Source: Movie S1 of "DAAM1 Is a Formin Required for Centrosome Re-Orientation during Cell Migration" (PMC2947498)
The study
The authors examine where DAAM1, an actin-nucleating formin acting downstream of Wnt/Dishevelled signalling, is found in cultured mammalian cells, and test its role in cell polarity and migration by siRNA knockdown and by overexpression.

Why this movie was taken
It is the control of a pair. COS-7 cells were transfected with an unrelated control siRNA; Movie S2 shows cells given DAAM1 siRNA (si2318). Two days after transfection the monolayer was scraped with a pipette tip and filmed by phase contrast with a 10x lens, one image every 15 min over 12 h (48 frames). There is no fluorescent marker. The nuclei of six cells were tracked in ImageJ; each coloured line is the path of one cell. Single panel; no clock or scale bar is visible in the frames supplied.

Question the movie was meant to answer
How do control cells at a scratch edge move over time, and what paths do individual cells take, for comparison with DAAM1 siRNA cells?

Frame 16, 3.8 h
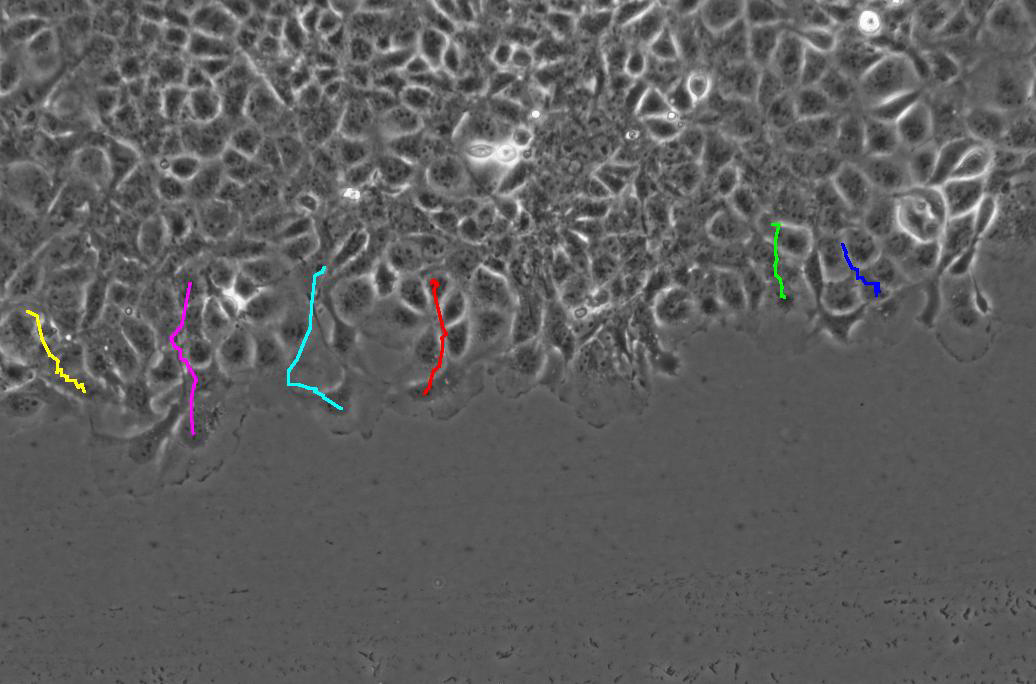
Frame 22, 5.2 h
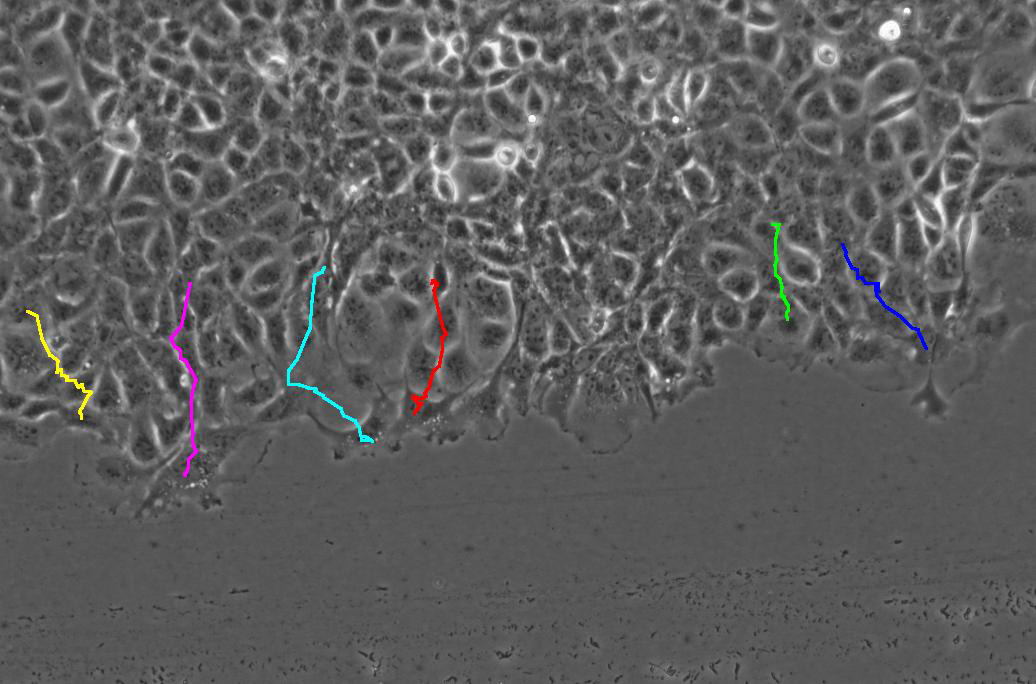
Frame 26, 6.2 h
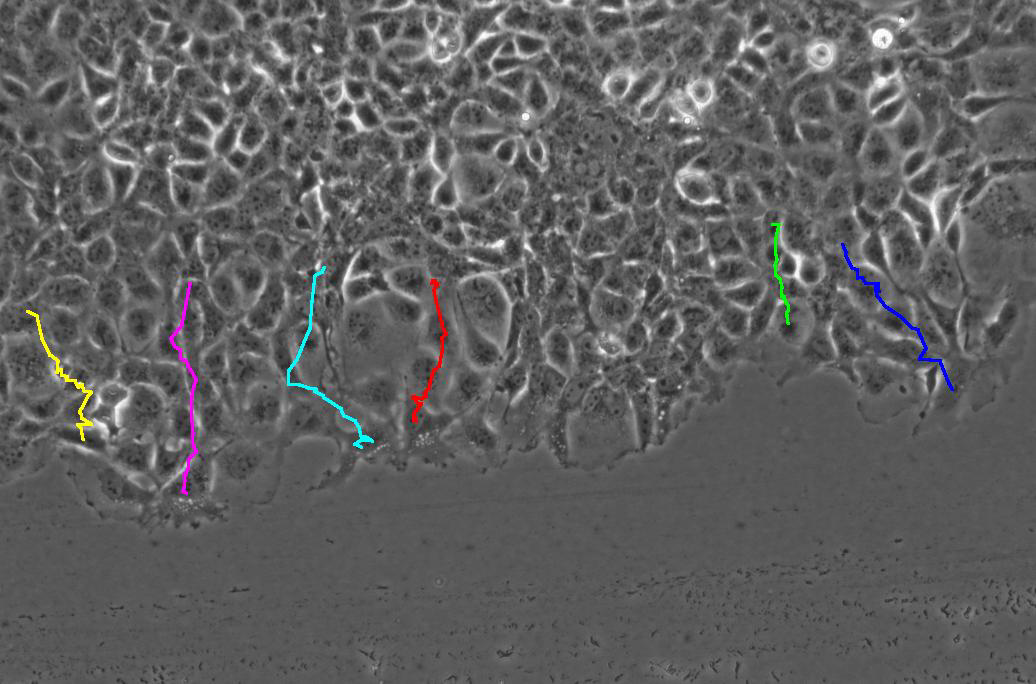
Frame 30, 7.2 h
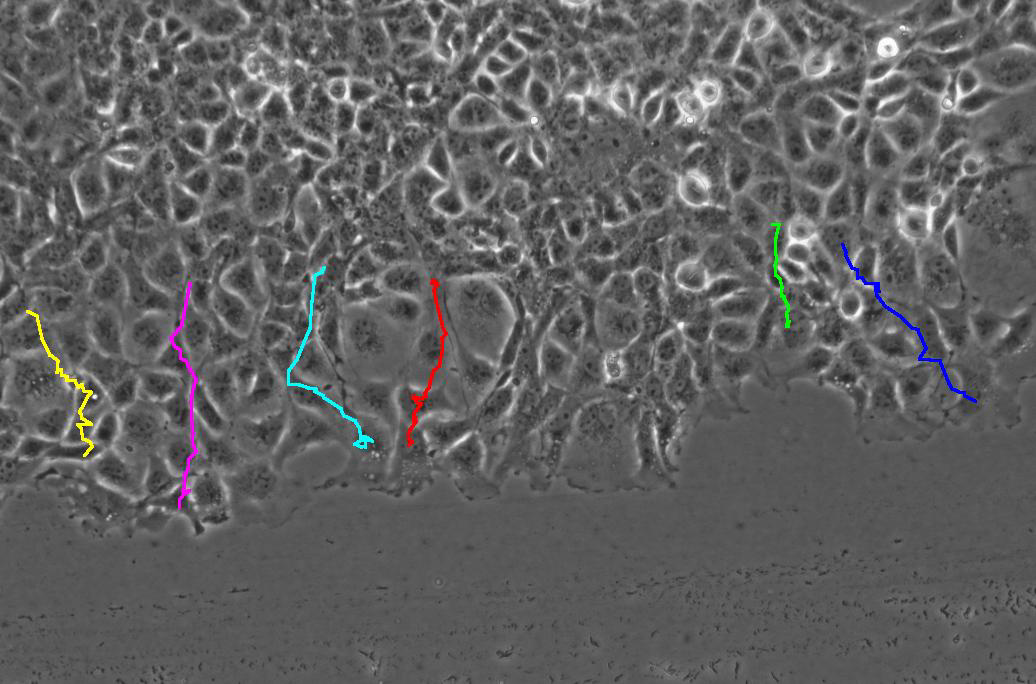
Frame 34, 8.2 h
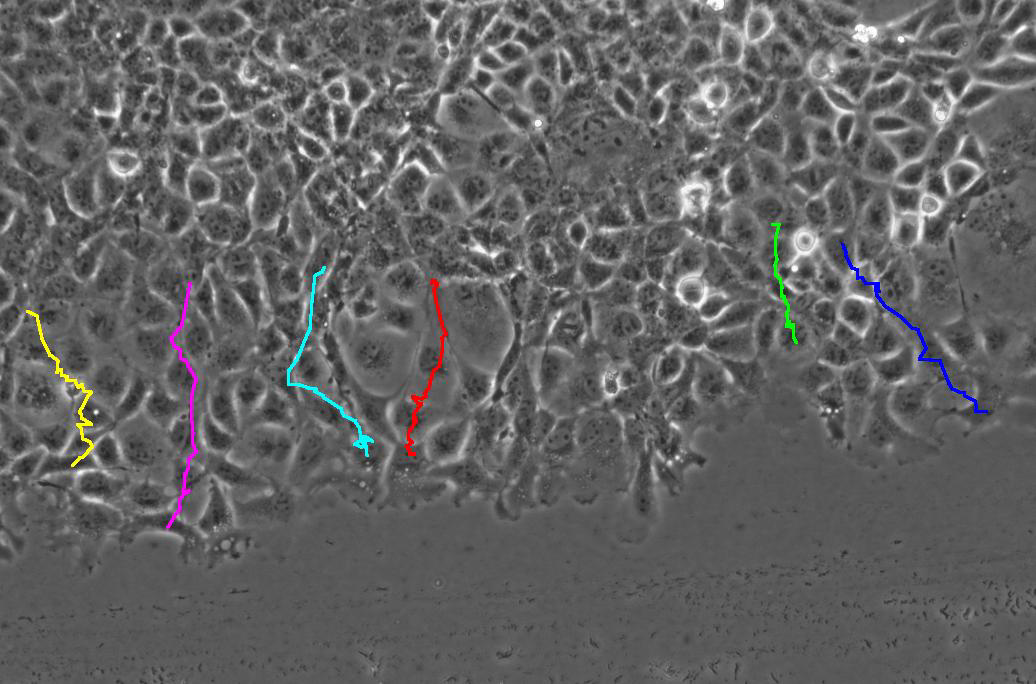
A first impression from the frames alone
Two leaders close a bay sideways in front of a lens-shaped domain whose rear arc stays near the old wound line. At about 3.0 h a smooth concave bay separates the two leaders. The crawler then runs sideways across its mouth, and the two tracked nuclei end less than half as far apart as they began. Behind them large, flat cells spread into a rounded domain bordered by thin curved cells. Its rear arc stays close to the original margin while its front moves out. The sideways run may therefore be local bay closure, through a contractile border or contact guidance along it, rather than lost polarity. That mechanism is inference. The notes describe the domain but do not link its origin to the bay and the crawler's turn.

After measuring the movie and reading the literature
Edge cell crawls sideways across a sealing bay
At one place in a scratched sheet of control COS-7 cells, the thin skirts of two front cells meet across an open bay while one of the cells walks sideways towards the other, and the edge cells behind them spread flat with a rear border that hardly moves.

The cause of this event cannot be established here: the movie has no actin, myosin or centrosome marker, and the general test that could be run was null. What can be said is what one crawler at one bay did.

When the control COS-7 sheet is scratched, two cells run ahead and the margin between them stays back, leaving a bay about 50 px deep by 1.25 h and about 90 px by 2.75-3.0 h. The left leader first goes straight out. By 1.5-2.0 h its thin lamella faces the bay; at 2.0-2.25 h its nucleus turns and goes about 73 px sideways in roughly 2.75 h. While the bay is open its outward progress almost stops. The two lamellae meet at about 3.5-3.75 h, and the nuclei converge from 165 px at most, and 108 at the start, to 50. Then the two advance side by side. Drift during the turn is below 1 px.

The domain behind them forms from first-row cells and the former tight cluster, which flatten. Its rear border moves little in patch tracking, kymographs and zoomed frames, but the tracker tends to under-track, the border at one position sinks about 45 px, one sampled point moves 58 px, and another stretch of the sheet is also slow.

The bay precedes the turn, its apex does not advance while it is open, and lamellae cross the mouth first. That favours lamella-led crawling over a contracting border, without excluding a cable. A flat follower travels behind the crescent cell and may steer it; half the sideways travel comes after the lamellae meet.

Two results weaken a causal link. Across tracked cells, more free space on one side did not predict sideways movement: 7 of 14 windows agree in the control, 8 of 13 in the siRNA movie, and the crawler itself agrees in only some windows. And one of six DAAM1 siRNA cells makes a similar run, its spacing to a neighbour falling from 96 to 52 px, with no deep bay or flat domain. Two of ten neighbouring pairs converge like this; four widen. Turn and domain may simply be two events in one place.

The paper plots the kinked, converging track in Fig. 4B without comment. The nearest published work shows protruding regions stalling until bays fill, and tangential forces in bays. What remains is a single example of a known kind. A modest caution follows: one of six tracked control cells made a clear sideways run, so such a path alone does not show lost direction.

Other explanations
1. Spontaneous persistent turn with chance convergence: about 25%. For: the null test, a similar turn in siRNA cells without a deep bay, 2 of 10 pairs converging. Against: direction and timing match the bay here; n=1.
2. Contractile (purse-string) border: about 13%. For: smooth concave margin, thin curved cells around the domain, both leaders move inward; tangential forces at concave edges are known. Against: apex stationary while depth grows to 90 px; lamellae cross the mouth first. No actomyosin data; not excluded.
3. Contact guidance along, or pushing by, a following cell: about 15%. For: from frames 12-20 a bright-edged flat cell lies directly behind the crescent and advances with it, and the run continues after lamella contact. Against: the lamella turned before that edge is distinct.
4. Drift or tracking artefact: under 2%; drift below 1 px during the turn and the cell body itself moves. For the rear border alone tracker bias is a larger concern, offset by kymographs and zooms.

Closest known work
Nearest: PMC4510701 (opened, passages; Gap geometry dictates epithelial closure efficiency). Concave bays advance faster and carry actomyosin cables with tangential forces; protruding regions halt until neighbouring bays catch up; also reported at spontaneous curvatures in a model wound. Same: a protruding cell stalls while its bay is open, then resumes. Differs: imaged actomyosin in epithelial gaps, no tracked cell crossing a bay mouth in the passages read; and here the apex does not advance faster before lamella closure.
PMC12527913 (opened, passages): crawling at convex edges, purse-string-like motion at concave ones; differs in focus (ER).
PMC6110746 (opened, passages): leader spacing set by force correlation length; concerns emergence, not convergence.
PMC3053312 (opened, passages): model in which crawling alone closes wounds and edge cells do not always move perpendicular to the border.
PMC3167843 (search hit only, a check, not opened): cell damage in scratch assays.
Left as new: one example of a leader crossing a bay mouth to travel beside another leader, with a flat domain behind.

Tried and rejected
General rule that edge cells move to the side with more free space: tested and not supported (27 informative windows, 15 agree; windows from one cell are not independent, and faint lamellae degrade the front). First reader's refuter, turning before any bay: not met, as the bay comes first. The actomyosin/recoil refuter cannot be tested. TV-L1 optical flow stopped at frame 34 and lost edge nuclei; not relied on. First patch-tracking run returned nothing. Automated mouth gap is noisy; contact time is by eye. Other bays flagged in a check were not checked frame by frame, so no rate is claimed.

